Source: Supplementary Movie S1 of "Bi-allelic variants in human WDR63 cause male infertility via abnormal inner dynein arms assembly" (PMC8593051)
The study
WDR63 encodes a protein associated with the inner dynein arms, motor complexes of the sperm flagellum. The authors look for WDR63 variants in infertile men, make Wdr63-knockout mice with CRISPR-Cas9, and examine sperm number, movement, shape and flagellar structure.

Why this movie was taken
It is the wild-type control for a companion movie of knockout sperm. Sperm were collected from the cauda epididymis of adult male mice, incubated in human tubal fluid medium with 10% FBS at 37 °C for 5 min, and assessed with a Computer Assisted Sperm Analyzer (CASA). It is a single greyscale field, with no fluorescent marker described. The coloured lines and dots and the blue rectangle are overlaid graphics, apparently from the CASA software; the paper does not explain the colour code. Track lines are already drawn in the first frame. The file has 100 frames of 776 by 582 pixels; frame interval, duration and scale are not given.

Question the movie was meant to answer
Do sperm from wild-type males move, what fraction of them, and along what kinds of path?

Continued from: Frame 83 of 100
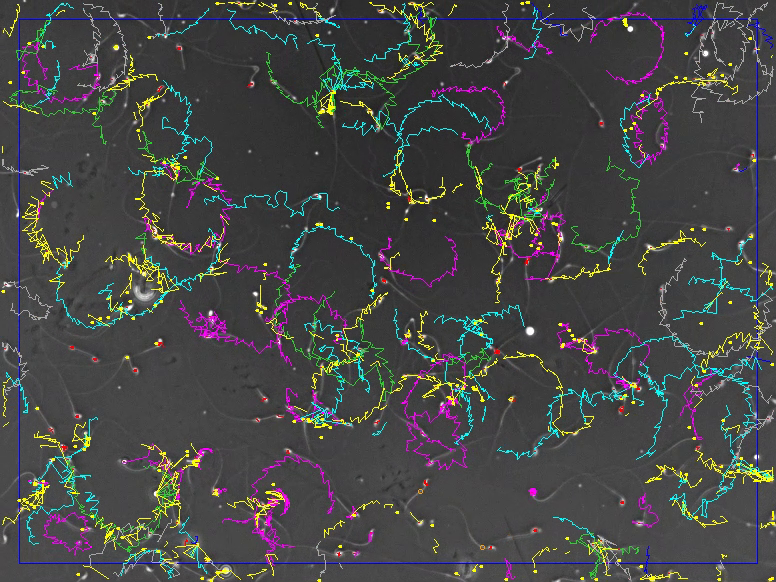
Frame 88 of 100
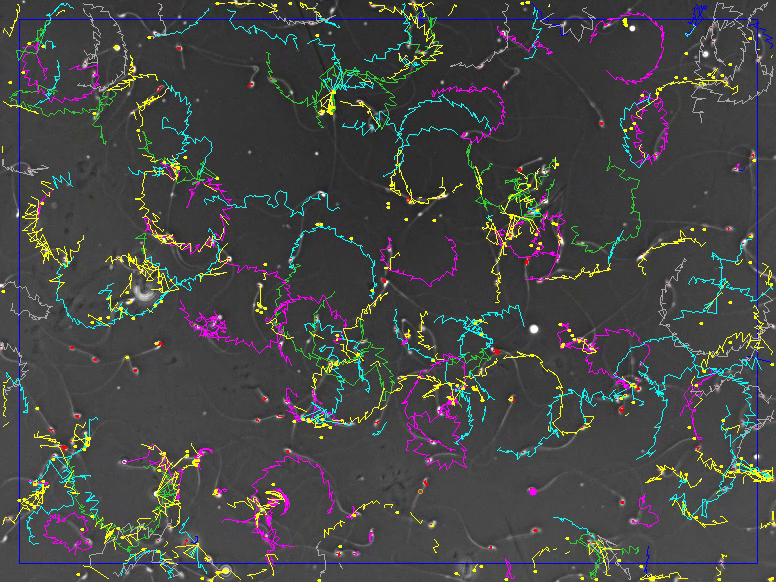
The beating sperm keep cycling, and a sperm on a second U-shaped path, above the one described so far, gives the clearest view of one bend building and releasing. Its flagellum tightens from an arch into a deep hook over about three frames, then opens to a flatter line by the last frame, while the head makes only a small excursion. The dyneins are therefore still producing strong curvature. If this bend is consistently deeper on one side, much of the force would turn or pull on the cell rather than advance it. Another sperm swims right beside it, so contact between them, or drag at the glass, could also hold it back. Sampling may distort the apparent build-up and release times.

The first U-path sperm meanwhile climbs the second arm of its U by about one head length.

By the arc's start, the small-marked head again stays fixed while its tail bows out and then straightens, so tethered beating persists late in the recording. The marked heads below the loop remain still. Two round bodies now creep the same way, so I cannot settle between gentle flow and local stirring.

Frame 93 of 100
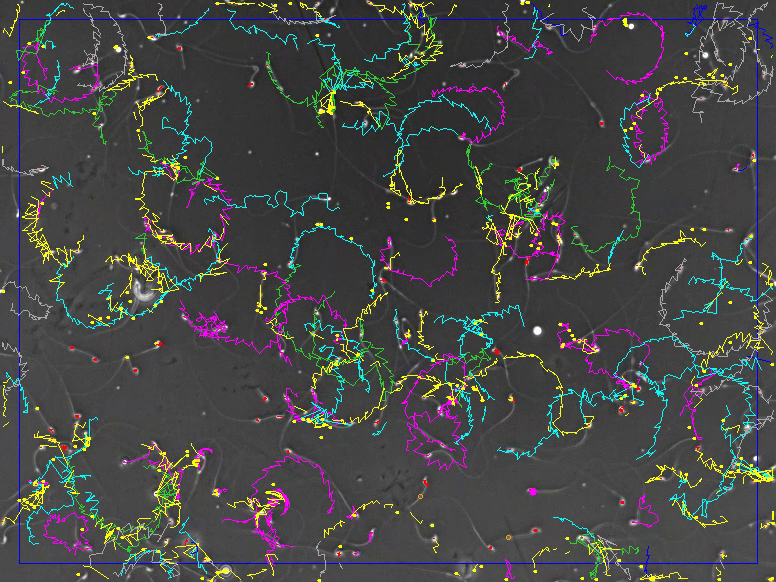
The beating sperm sustain their motor output, and the sperm on the upper U-shaped path repeats its deep bend. Its tail starts almost straight, arches, tightens into a wide hook by the fourth frame, then hangs much straighter in the next, while its head gains only a little. The hook recurs about five frames after the last one and opens toward the same side, which supports a one-sided waveform in which dyneins on one side of the axoneme probably dominate. That would spend force on turning, although contact with the sperm beside it could look similar and sampling may distort the timing.

The small-marked cell by the arc's start bows, straightens and bows again with its head fixed, so tethering has not stopped its bend cycle. The broad-arc sperm beside the tangle swings its tail from one side to the other as its head edges along. The wavy-path and lower U-path sperm gain a little more ground. The marked heads below the loop remain still, so beating and non-beating cells persist together late in the recording.

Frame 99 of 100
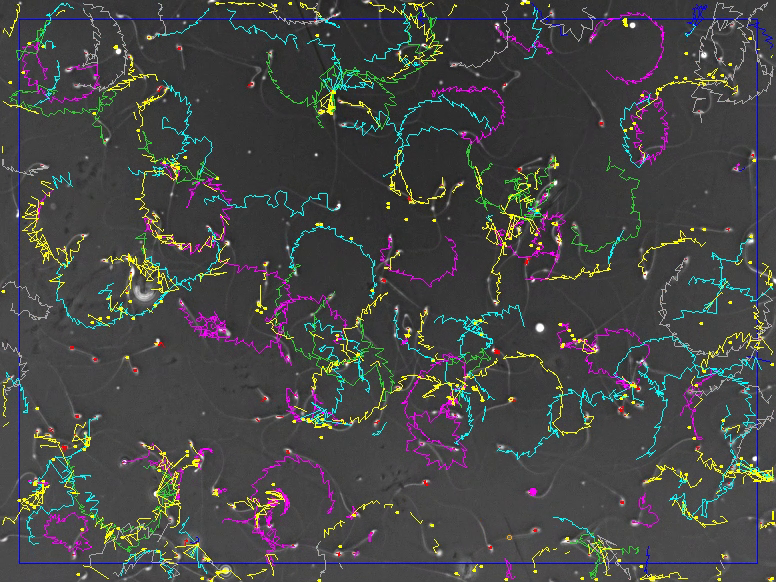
The motile sperm keep beating to the end, and slow swimmers complete their drawn paths. The wavy-path sperm first shifts its head sideways, then edges forward to the end of its track. The sperm on both U-shaped paths also reach or come very close to the far ends of theirs. These arrivals support the reading that the tracks summarise the whole recording, and show that small, uneven gains from a working axoneme add up to a curved trajectory.

Tethered cells use the same beat to turn on the spot. The small-marked cell by the arc's start, another just below it and the one below the star-like track keep their heads fixed, yet their tails have swung progressively round since the first frame, by roughly a third of a turn to more than half a turn. In other work, mouse sperm held at the head base spin this way, the direction set by which side of the head faces the glass (PMC4354980). The straight-tailed cell shows no such turn and remains rigid.

This wild-type sample therefore holds travelling, tethered-but-beating and non-beating sperm. Head travel alone would undercount working dynein motors, while drifting round bodies could add false movement.

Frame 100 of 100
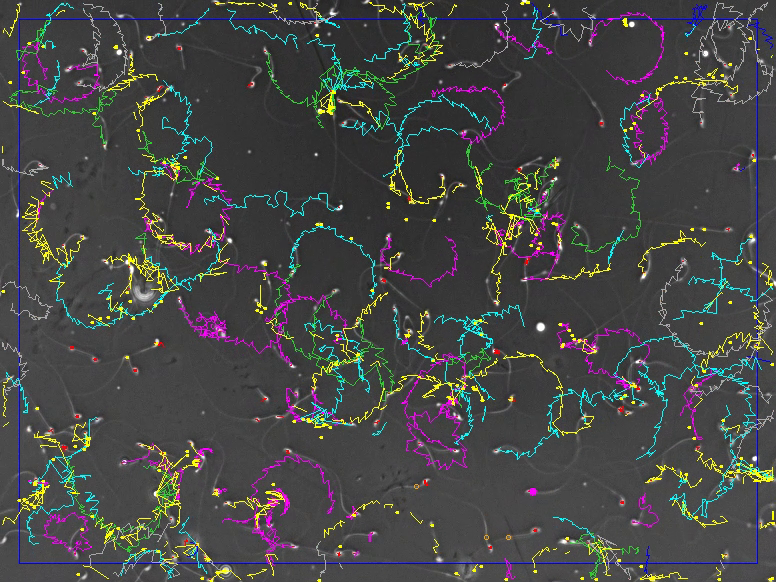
The sperm are still beating in the last frame, and one frame is only a fraction of the apparent beat. The short-track cell beside the end of the lower U shows it best: its tail now forms a clear broad arch while its head shifts only slightly, as expected if dynein-driven sliding reshapes the flagellum before much net travel builds up. Below the arc's start, a small-marked cell bends sharply near its neck while its head stays put, so tethered beating lasts to the end.

In the crowded loop below the arched path, a head shifts outward to the tip of its drawn track, further support that the tracks span the recording. The wavy-path and lower U-path cells barely move. The straight-tailed cell near the end of that U lies exactly as it did at the start, so it has shown no bending or travel in the whole recording.

For the wild-type baseline, motility is thus sustained but mixed, with many curved, serrated paths.

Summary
Wild-type sperm swim when dyneins slide the axoneme's microtubule doublets and the resulting bends push on the fluid. Frame interval is not given, so times are frame numbers. Beating was already under way by frames 1–8 and continued to frame 100, with no overall activation or decline that I could see. Bends reversed with an apparent cycle of about 5 frames, although slow sampling could distort this. Each stroke rocked the head and added a small gain. The large-arc sperm started at the arc's base, reached its apex at about frames 52–56 and then moved down the far limb. The wavy-path sperm was near its path's start at frame 32, about midway at frame 57 and at its end by frames 99–100. The lower U-path sperm advanced throughout, usually by about half to one head length per five frames, with a surge of about two head lengths at frames 52–57. The upper U-path carried other sperm, one of which hooked its tail deeply (frames 84–93). Other heads stayed fixed, some with beating tails, others, such as the straight-tailed cell beside the large arc, with no visible bending in any frame.

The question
Largely answered for movement and path, only roughly for fraction. Wild-type sperm clearly move: the wavy-path, large-arc and U-path cells all travel far, with tails visibly beating. Paths are mostly serrated and curved, including broad arcs and loops, with some wavy or tangled ones. Following heads to their tracks' ends supports these as real trajectories.

Probably more than half of the marked sperm travel. About 33 marks stayed in place, while about 40–70 changed position in each frame sampled. The companion knockout movie, counted the same way, has about 12 fixed marks, under 10 changing ones, and almost no visible movement. The count is rough: some moving heads carry no mark, crossing tracks create false ones and crowded cells may exchange identities. Fixed heads include the isolated group left of centre, nearly unchanged from frame 1 to 100, and several tethered cells that beat. Speed needs the missing time and length scales.

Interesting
First, at least five sperm beat while their heads stay fixed, and their tails swing slowly round, by about 100° to 240° over the recording. Four turn one way and one the other. Head travel therefore undercounts working motors. The turning is clear; attachment to the glass is probable, and other work saw tethered mouse sperm spin in a direction set by which side of the head faces the glass (PMC4354980). Non-stick chambers, a viability dye and imaging of head orientation would test it.

Second, many free cells turn, and a sperm on the upper U-path hooks its flagellum repeatedly toward one side (about frames 87 and 92). One-sided dynein activity could steer them, but the glass, or the sperm swimming beside it, could too. In other work, non-rolling mouse sperm with asymmetric waveforms swim in circles (PMC4354980). I am moderately sure of the asymmetry and unsure of its cause. High-speed waveform tracing in shallow and deep chambers, with turning direction scored against the hooked head's orientation, would separate these.

Third, progress per beat differs between cells and changes within one cell, as in the lower U-path sperm's surge at frames 52–57. This could reflect intermittent adhesion, waveform changes or uneven activation. I am fairly sure of the variation, not its source. Following single sperm for longer, before and after bicarbonate or cAMP stimulation and on non-stick surfaces, would test this.

